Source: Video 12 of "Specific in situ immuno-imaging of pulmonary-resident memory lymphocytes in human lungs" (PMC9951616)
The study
The authors develop fibre-based optical endomicroscopy, combining fluorescence intensity and lifetime imaging, to look for tissue-resident memory T and B cells in donated human lungs ventilated outside the body.

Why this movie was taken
Fluorescent antibodies, FITC anti-CD69 (green) and PE-Dazzle anti-CD20 (red), were instilled directly into the alveolar space through the imaging fibre, with no wash; no pre-labelled cells were added. CD20 marks B cells; CD69 is used as the tissue-residency marker. Lung tissue, notably elastin, also autofluoresces in green. Four panels, left to right: green intensity, green lifetime, red intensity, red lifetime. Colour bars run 20-120 (intensity) and 0-5 (lifetime, unit not printed, presumably ns). Emission bands are 498-565 nm (green) and 620-764 nm (red). Imaging is about 3 frames per second; scale bar 100 µm. The first and last frames carry different recording stamps (14.24.21 and 14.25.33), so the file appears to join separate recordings; time since delivery is not printed.

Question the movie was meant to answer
After antibody delivery, what signal appears in each channel, where, and can any labelled cells be told apart from the lung background?

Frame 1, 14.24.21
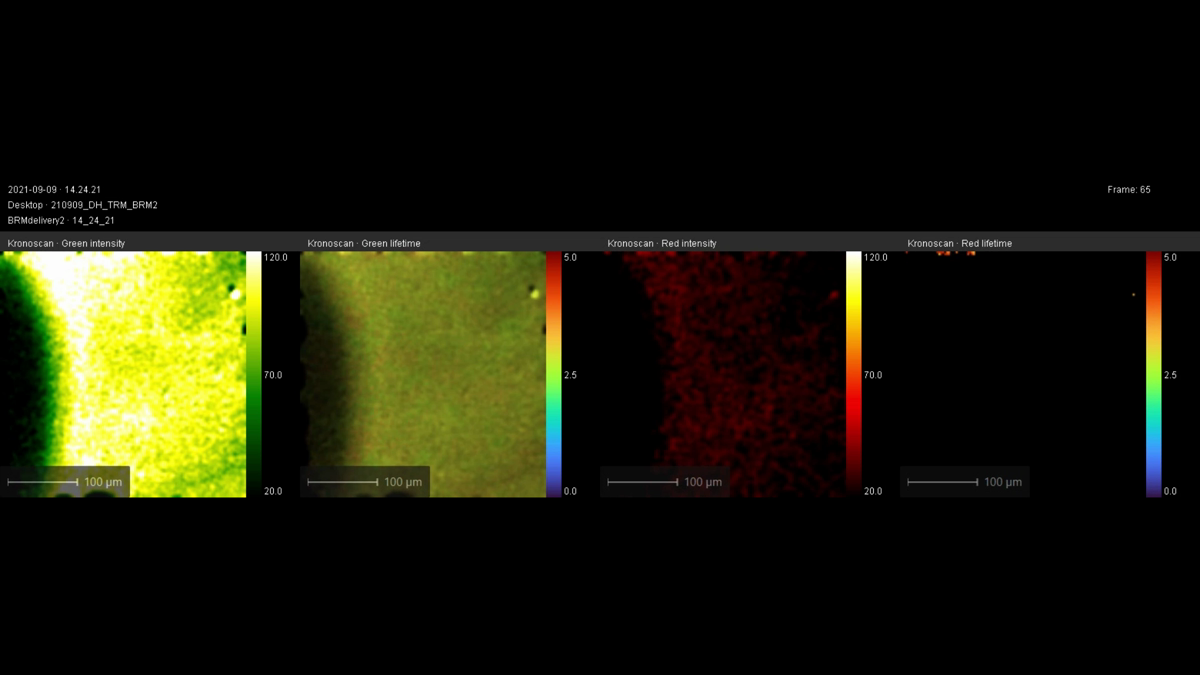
The system is the distal human lung, donated and ventilated outside the body, viewed through a fibre lying in the alveolar space. Thin, elastin-rich alveolar walls recoil with each breath around airspaces where macrophages and lymphocytes can sit. Resident memory lymphocytes stay in tissue instead of recirculating; CD69 helps hold them there by antagonising the exit receptor S1PR1, and CD20 marks B cells. The experiment asks whether anti-CD69-FITC and anti-CD20-PE-Dazzle, instilled without a wash, can pick out the lung's own cells. A resident B cell should carry both signals; a CD69-positive T cell, FITC alone.

At this moment the FITC band is flooded by a nearly continuous, partly saturated signal showing no elastin strands or alveolar mesh. Unbound antibody pooled in fluid probably dominates, but a nearly as bright flood closes the authors' movie labelled as baseline, so autofluorescent fluid is not excluded. The smooth, curved dark region beside it may be trapped air. Lifetime is fairly uniform, near 2.8–2.9 on the scale, so it separates no cell population from the background. The PE-Dazzle band is faint, follows the same bright area, and yields almost no lifetime readout, so dilute antibody and spillover or autofluorescence remain possible. The compact bright spot paired with a dark one at the field edge is a fibre mark, since the same pair sits there in the baseline movie. No labelled cell is identifiable yet.

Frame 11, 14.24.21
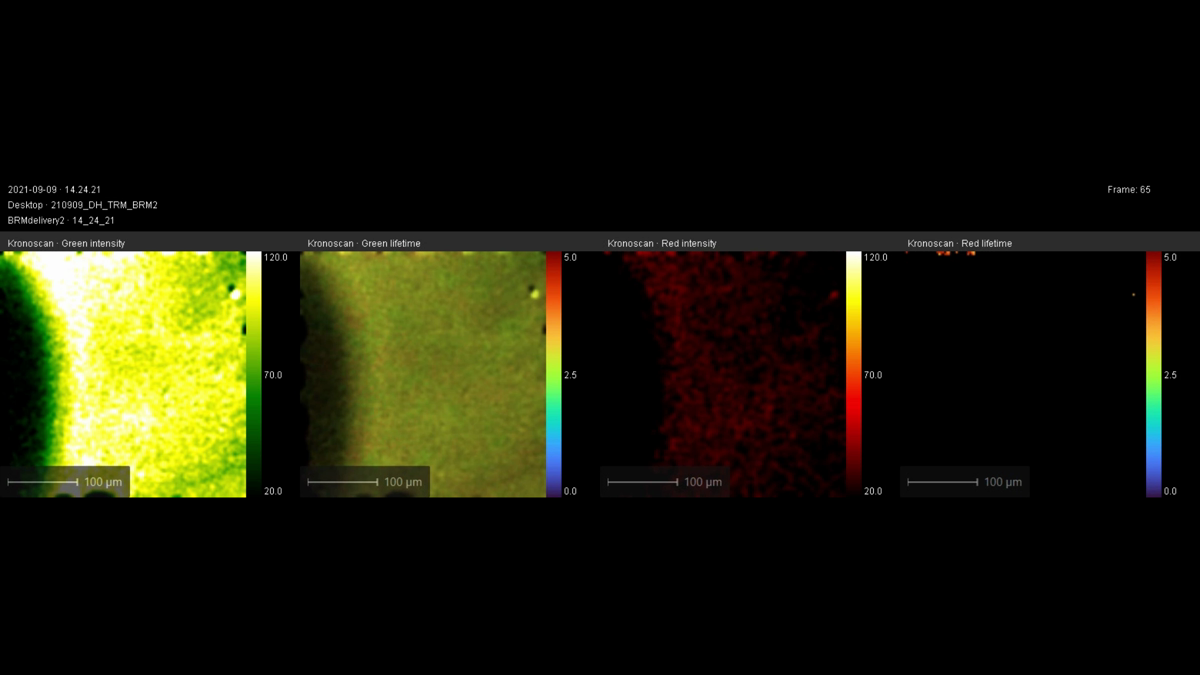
The lung shows no change over this interval, and the stillness says nothing about its physiology. The printed frame count stays at 65 and even the fine grain of the faint PE-Dazzle-band signal repeats, so this is almost certainly one held exposure. It cannot show whether the alveolar walls are moving with ventilation, whether the antibody-laden fluid is mixing, or whether any cell stays put as a resident lymphocyte would.

The compact spot beside the dark one also has a weak counterpart in the PE-Dazzle band, with only about a pixel of lifetime readout. It is not a candidate CD69-positive B cell: the pair occupies the same place in the authors' baseline movie, and there too it gains a weak PE-Dazzle-band signal when a bright flood lies over the tip. It is a mark on the fibre passing on the flood's light, and a warning that weak signal in both bands does not by itself mean a doubly labelled cell.

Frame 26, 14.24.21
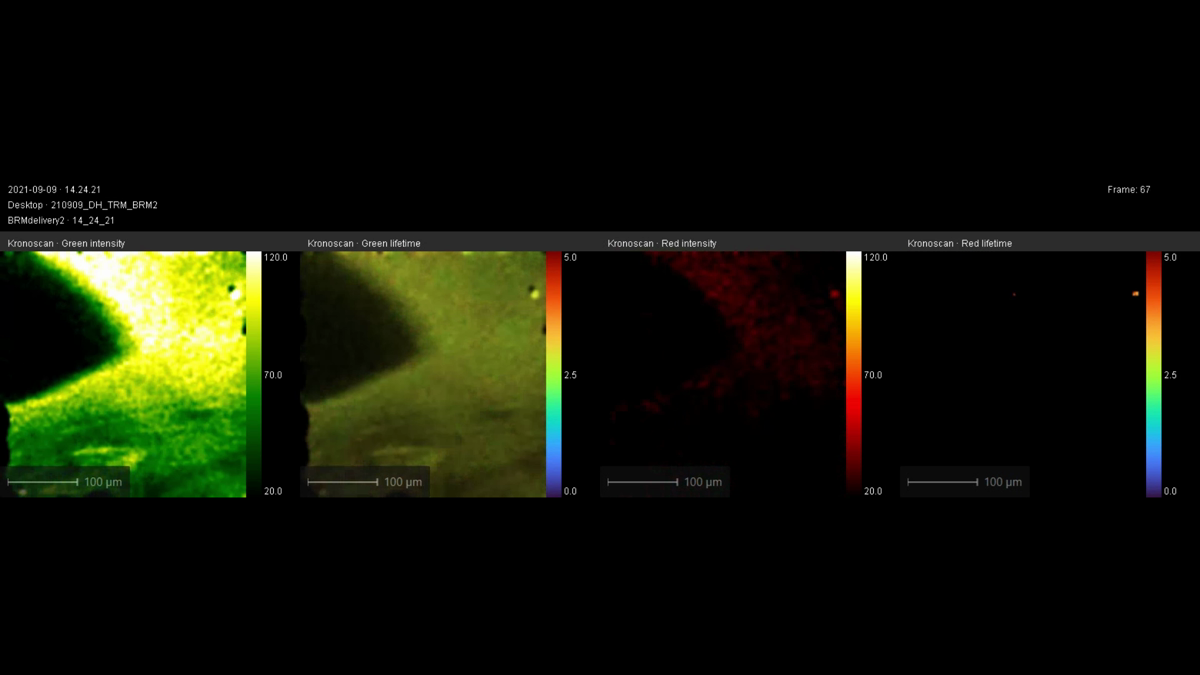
The antibody-laden fluid and the dark space beside it shift against the fibre tip within about two exposures, less than a second: slightly at first, then abruptly, as the smooth dark edge becomes a wedge reaching roughly 100 µm further into the field. That is far too fast for lymphocyte crawling. Ventilation, fibre movement or an air-fluid boundary sliding past probably drives it, and motion during a single scan may exaggerate the wedge.

Beneath the wedge, the FITC-band signal drops and streaks appear. These may be elastin-rich wall showing where the antibody pool is thinner, or motion-smeared fluid; no alveolar mesh confirms tissue. The PE-Dazzle-band signal fades there too, fitting a shared antibody pool or spillover, while FITC-band lifetime stays broadly similar.

The compact spot and its dark partner keep their place while everything else moves, as a mark on the fibre should.

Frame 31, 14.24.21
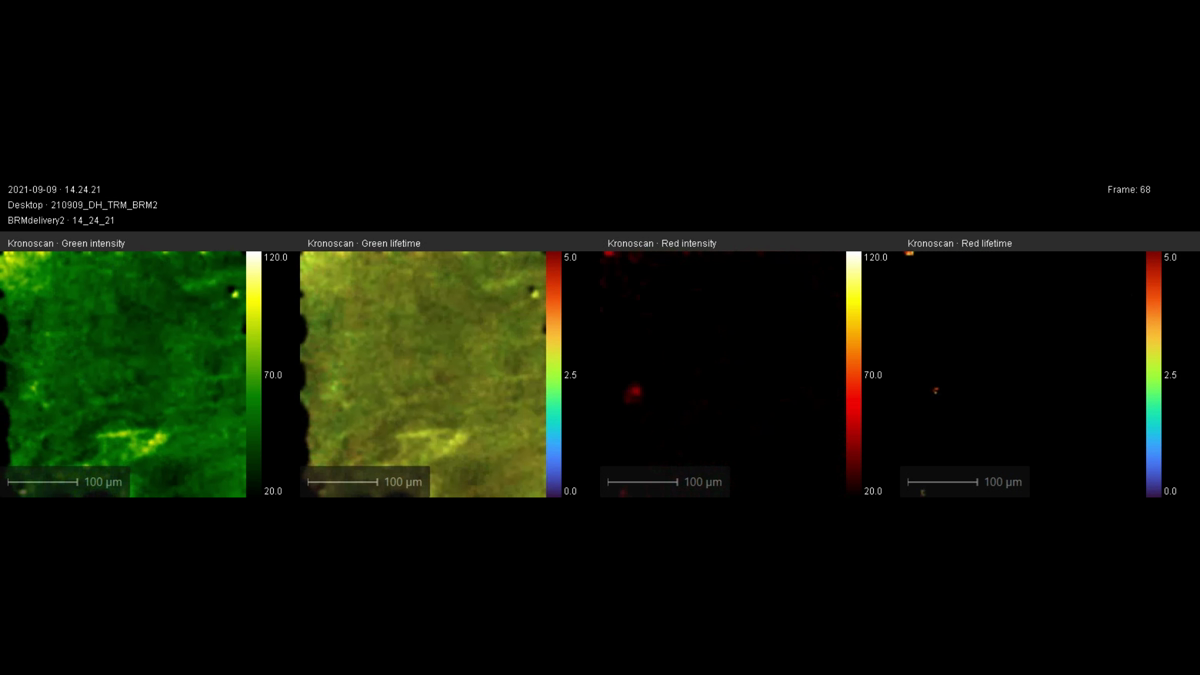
The antibody pool and its dark wedge leave the view within one exposure, about a third of a second, so the fibre tip has probably moved or been pressed against alveolar wall, displacing the fluid. FITC-band signal drops to a streaky, moderate level with one bright strand, fitting elastin-rich tissue, though residual antibody may contribute. Its lifetime, near 2.8, is practically the pool's, so lifetime does not tell residual antibody from tissue autofluorescence here.

As the pool goes, the PE-Dazzle-band haze disappears, exposing a compact spot roughly 15 µm across with a few pixels of lifetime readout. Simple FITC spillover explains it poorly, since the brighter strand gives no such signal. It is the first plausible labelled cell: a CD20-positive B cell is possible, but its apparent size also suits an autofluorescent macrophage, antibody clump or blurred smaller cell. Only a weak FITC focus rises above the background there, so CD69 is unresolved.

The fibre mark stays put yet dims and loses its PE-Dazzle-band signal, so that signal came from the overlying pool.

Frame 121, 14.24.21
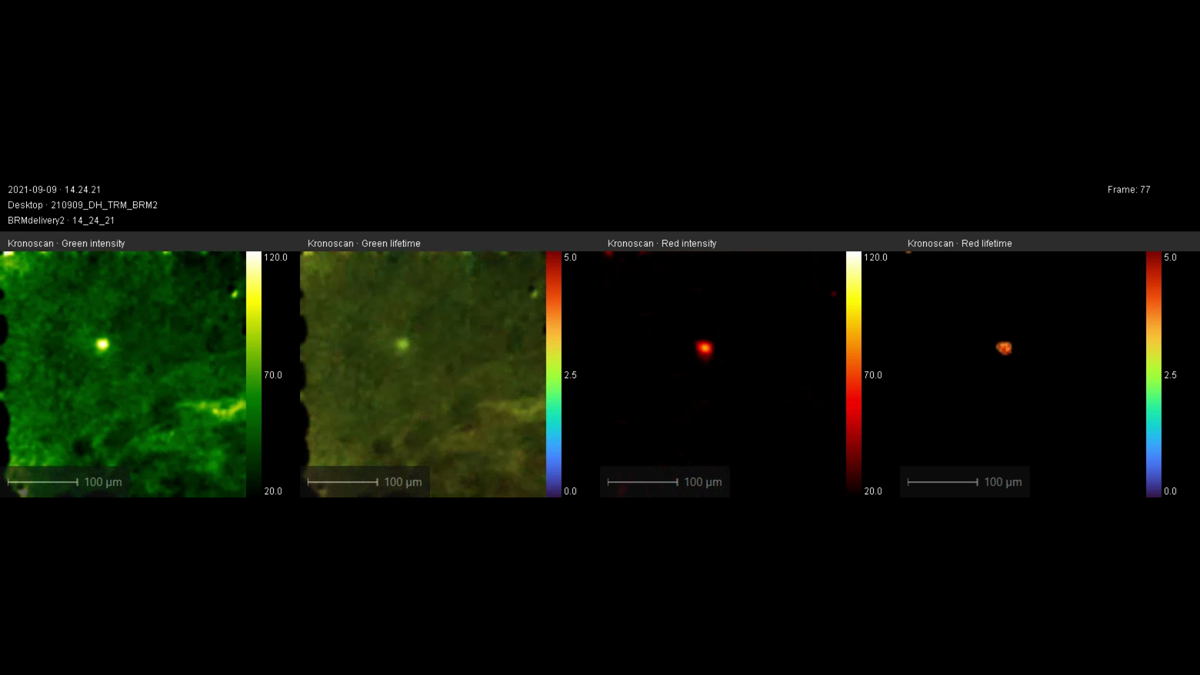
The suspected cell now gives a clear signal in both bands, making it the first candidate for a CD69-positive B cell in this lung. It brightens over about three seconds while travelling roughly 110 µm, alongside the elastin-like strand. Tissue sliding past the fibre, through ventilation or probe movement, explains this better than crawling. Both signals rise too quickly for antibody binding to be the likely cause; the cell probably came closer to the fibre tip, so the faint FITC signal noted earlier need not have meant low CD69.

The PE-Dazzle-band lifetime is about 4, against roughly 2.5–3 for the same spot in the FITC band. Together with the strand's lack of PE-Dazzle-band signal, this argues against simple FITC spillover. The spot's FITC-band lifetime also looks slightly shorter than the strand's, suggesting a source other than elastin. A broadly autofluorescent macrophage, non-specific uptake or an antibody clump remains possible, and moving with tissue does not prove residency.

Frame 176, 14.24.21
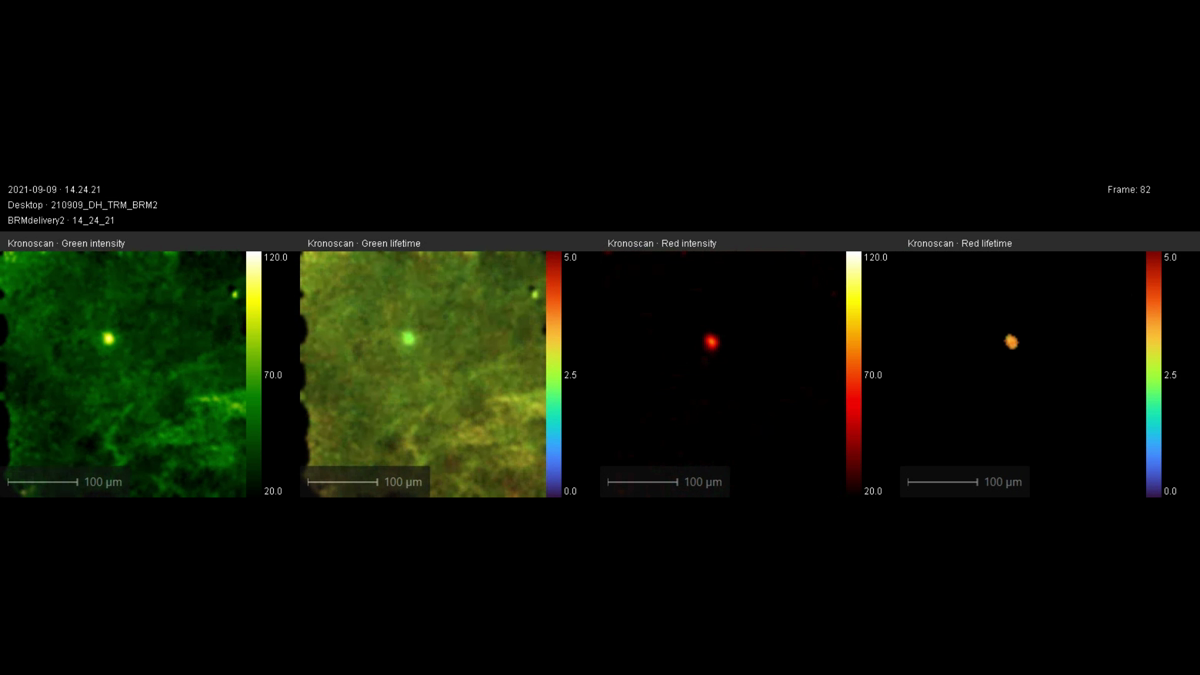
The suspected cell settles with the tissue: it moves roughly 12–15 µm, almost all within the first two exposures, then stays nearly still for about a second. The neighbouring elastin-like strand shifts the same way, so the cell is probably carried by the tissue rather than crawling or drifting in fluid. Adhesion to alveolar wall would suit a resident lymphocyte or a macrophage equally.

As movement stops, the strand fades into a looser fibrous mesh and the cell dims somewhat in both bands, mostly in the PE-Dazzle band. A small change in depth at the fibre tip fits this timing best; bleaching may add to it, and loss of antibody is unlikely this fast. The cell's PE-Dazzle-band lifetime also falls, from about 3.9 to 3.5, during that first move. A different mix of cell and background light would explain this; one fixed emitter should not change. Its FITC-band lifetime, now near 2.4, stands out more clearly from the strand's 2.8, strengthening the case for a source other than elastin. Neither lifetime rules out macrophage autofluorescence or an antibody clump.

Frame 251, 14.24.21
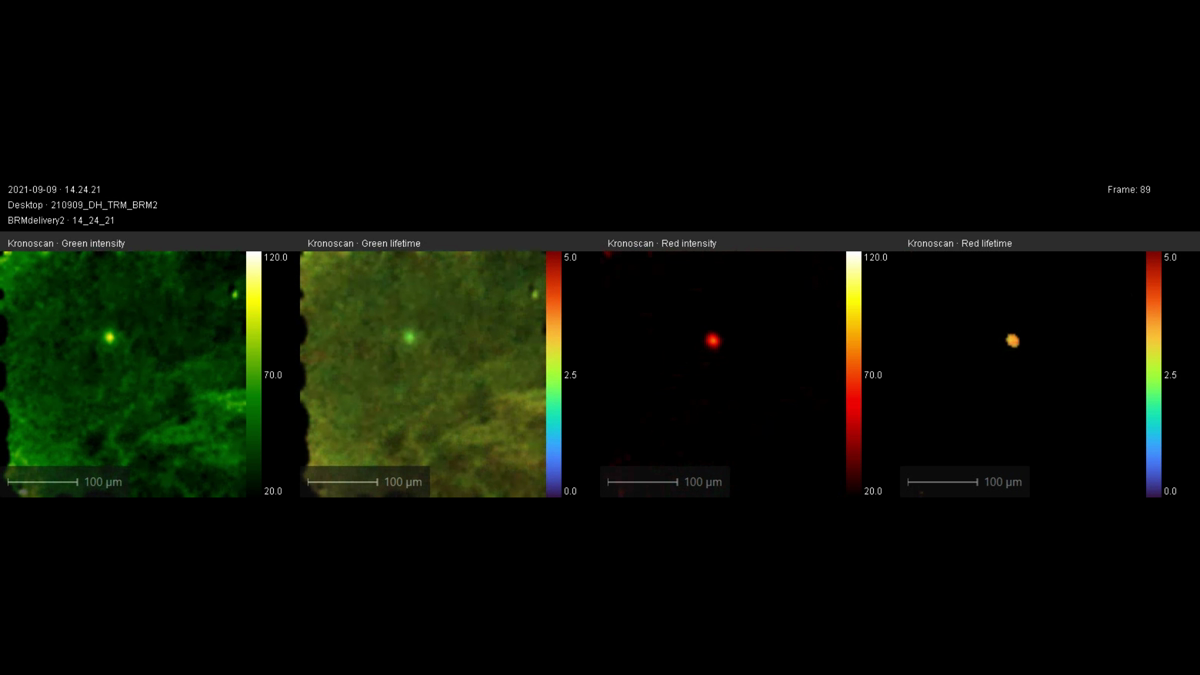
The suspected cell stays anchored within the tissue, drifting only about 3–5 µm over roughly two seconds while the neighbouring fibres hold almost the same position. It neither crawls nor washes away in fluid, but this is too short to show residency, and an adherent macrophage would look the same.

Its PE-Dazzle-band signal flickers without a steady decline, so a depth change now explains the earlier dimming better than bleaching. Its PE-Dazzle-band lifetime holds near 3.4–3.5 and its FITC-band lifetime near 2.3, well below the fibres' 2.8: over these two seconds the emitters look stable. The FITC-band spot weakens modestly near the end as the fibres soften. An abrupt darkening of the FITC lifetime panel spares neither cell nor tissue and leaves their hues similar, so it is probably display scaling or signal level, not a lifetime change.

No second labelled cell is separable. Scattered patches of shorter FITC-band lifetime have no matching spot of FITC intensity, so they look like measurement noise and not CD69-positive, CD20-negative cells.

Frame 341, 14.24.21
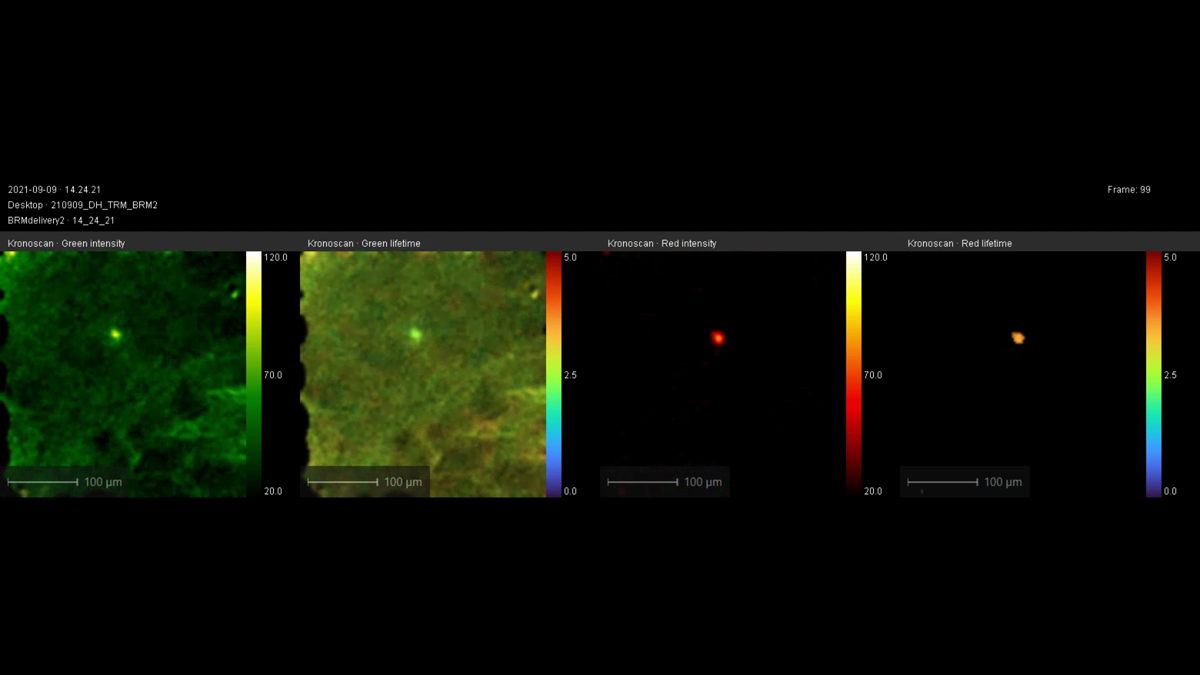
The suspected cell again rides with the alveolar tissue: it shifts about 10 µm in little over a second, then holds within about 3 µm for the next one and a half. A nearby gap in the fibrous background shifts the same way, so passive displacement by probe movement or ventilation explains this better than crawling. Attachment through a second small slide supports adhesion, but not residency.

Late on, the broader bright fibres fade and finer strands appear, as expected if the fibre tip now samples a slightly different depth or pressed layer. The cell's FITC-band signal weakens with the tissue, while its PE-Dazzle-band signal and lifetime near 3.6 largely persist, giving no sign of antibody loss.

The FITC lifetime panel darkens and then brightens abruptly without matching FITC intensity, supporting display scaling. One candidate remains, with macrophage autofluorescence and antibody clumping still unexcluded.

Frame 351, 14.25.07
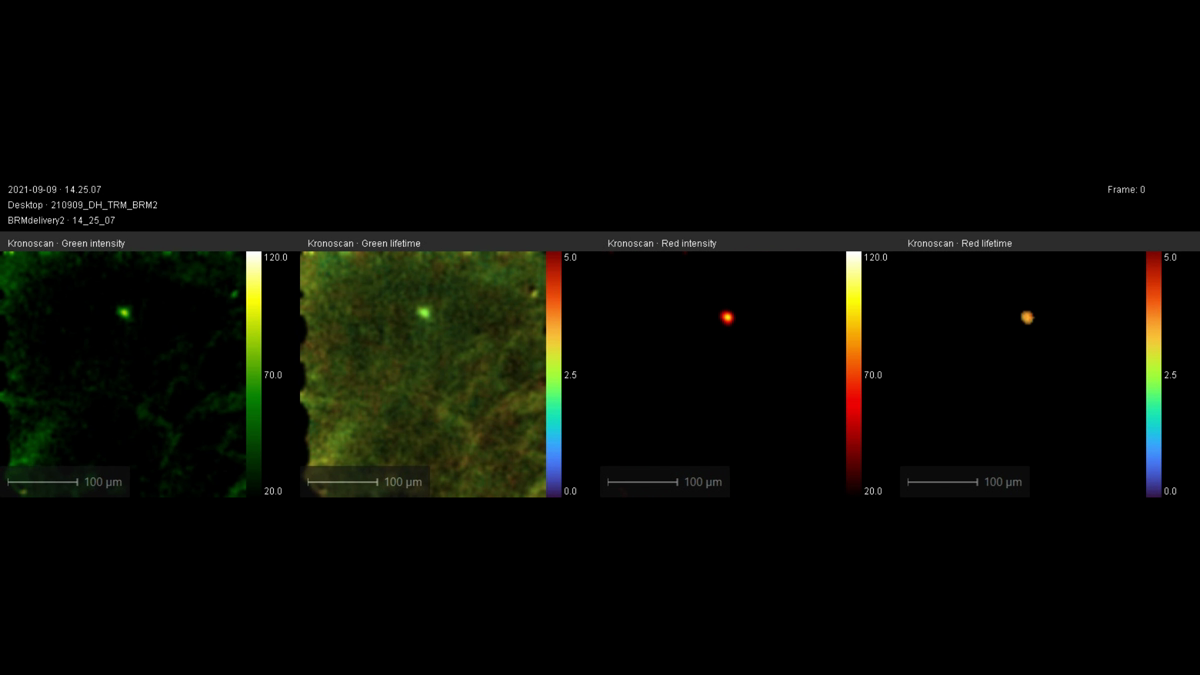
The suspected cell, or one very like it, is still in view at the start of a separate recording. It lies about 30 µm from its last position, but the gap hides how it got there, so neither crawling nor residency can be inferred. If it is the same cell, its PE-Dazzle-band signal is brighter than before the break and its FITC-band signal only about a tenth lower, arguing against rapid bleaching or wash-off.

The surrounding FITC-band signal has fallen much more than the cell's, leaving a faint branching mesh that is probably elastin-rich wall. Less free antibody, a different depth or tissue site, or changed acquisition settings could explain this. The cell's brightness therefore does not simply follow the background haze, and it now stands out better by FITC intensity.

Its PE-Dazzle-band lifetime is about 3.4, close to the 3.5 before the break, which fits the same emitter, but antibody clump and macrophage remain possible.

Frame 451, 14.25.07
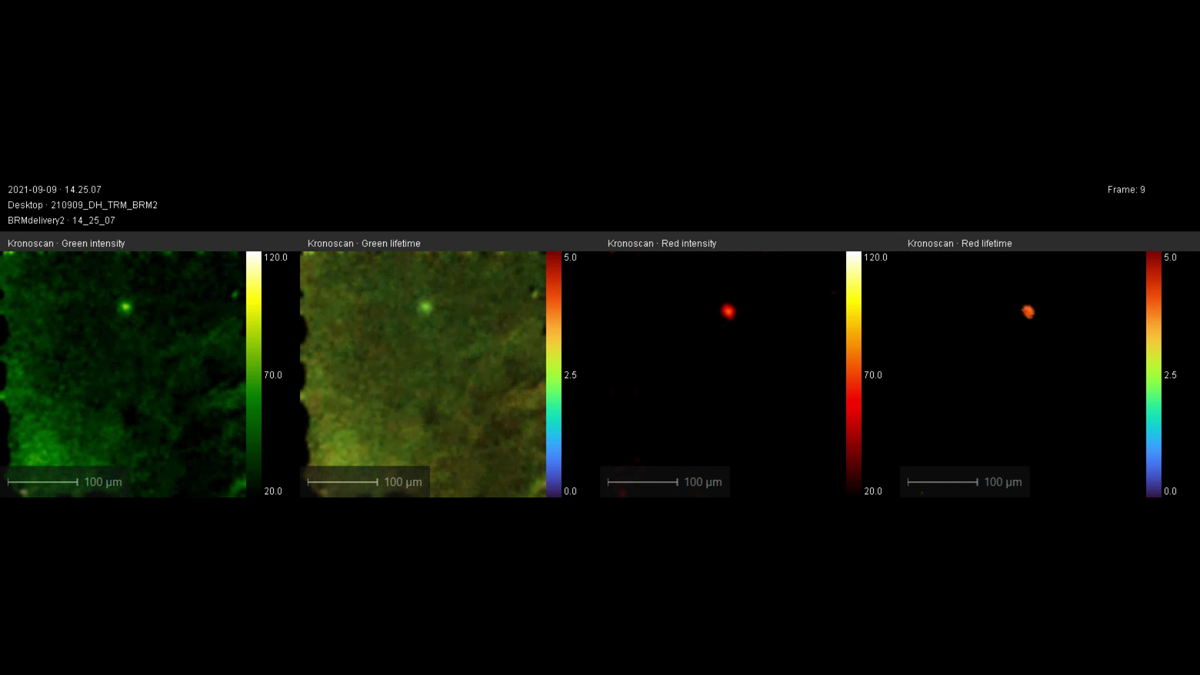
The suspected cell stays attached while FITC-band haze spreads around it. Within the first exposure the signal rises unevenly, strongest in the far corner of the field, then fills much of the darker area and veils the faint branching mesh. Antibody-laden fluid flowing back between fibre and wall could explain this; a depth change fits as well, and nothing here marks the haze as antibody. A simple gain increase fits poorly, since the cell gains no lasting brightness in either band. The earlier gain in FITC contrast over background was therefore transient.

The cell moves only about 10 µm, mainly in the first second, and a dark gap in the background shifts similarly, so tissue probably carries it.

Its PE-Dazzle-band signal weakens and loses its hot core, while the lifetime lengthens from about 3.4 to 3.9. Defocus or photobleaching could cause the dimming; photon-count effects or a changing emitter mixture could contribute to the lifetime shift. Lifetime cannot separate CD20 antibody from macrophage autofluorescence.

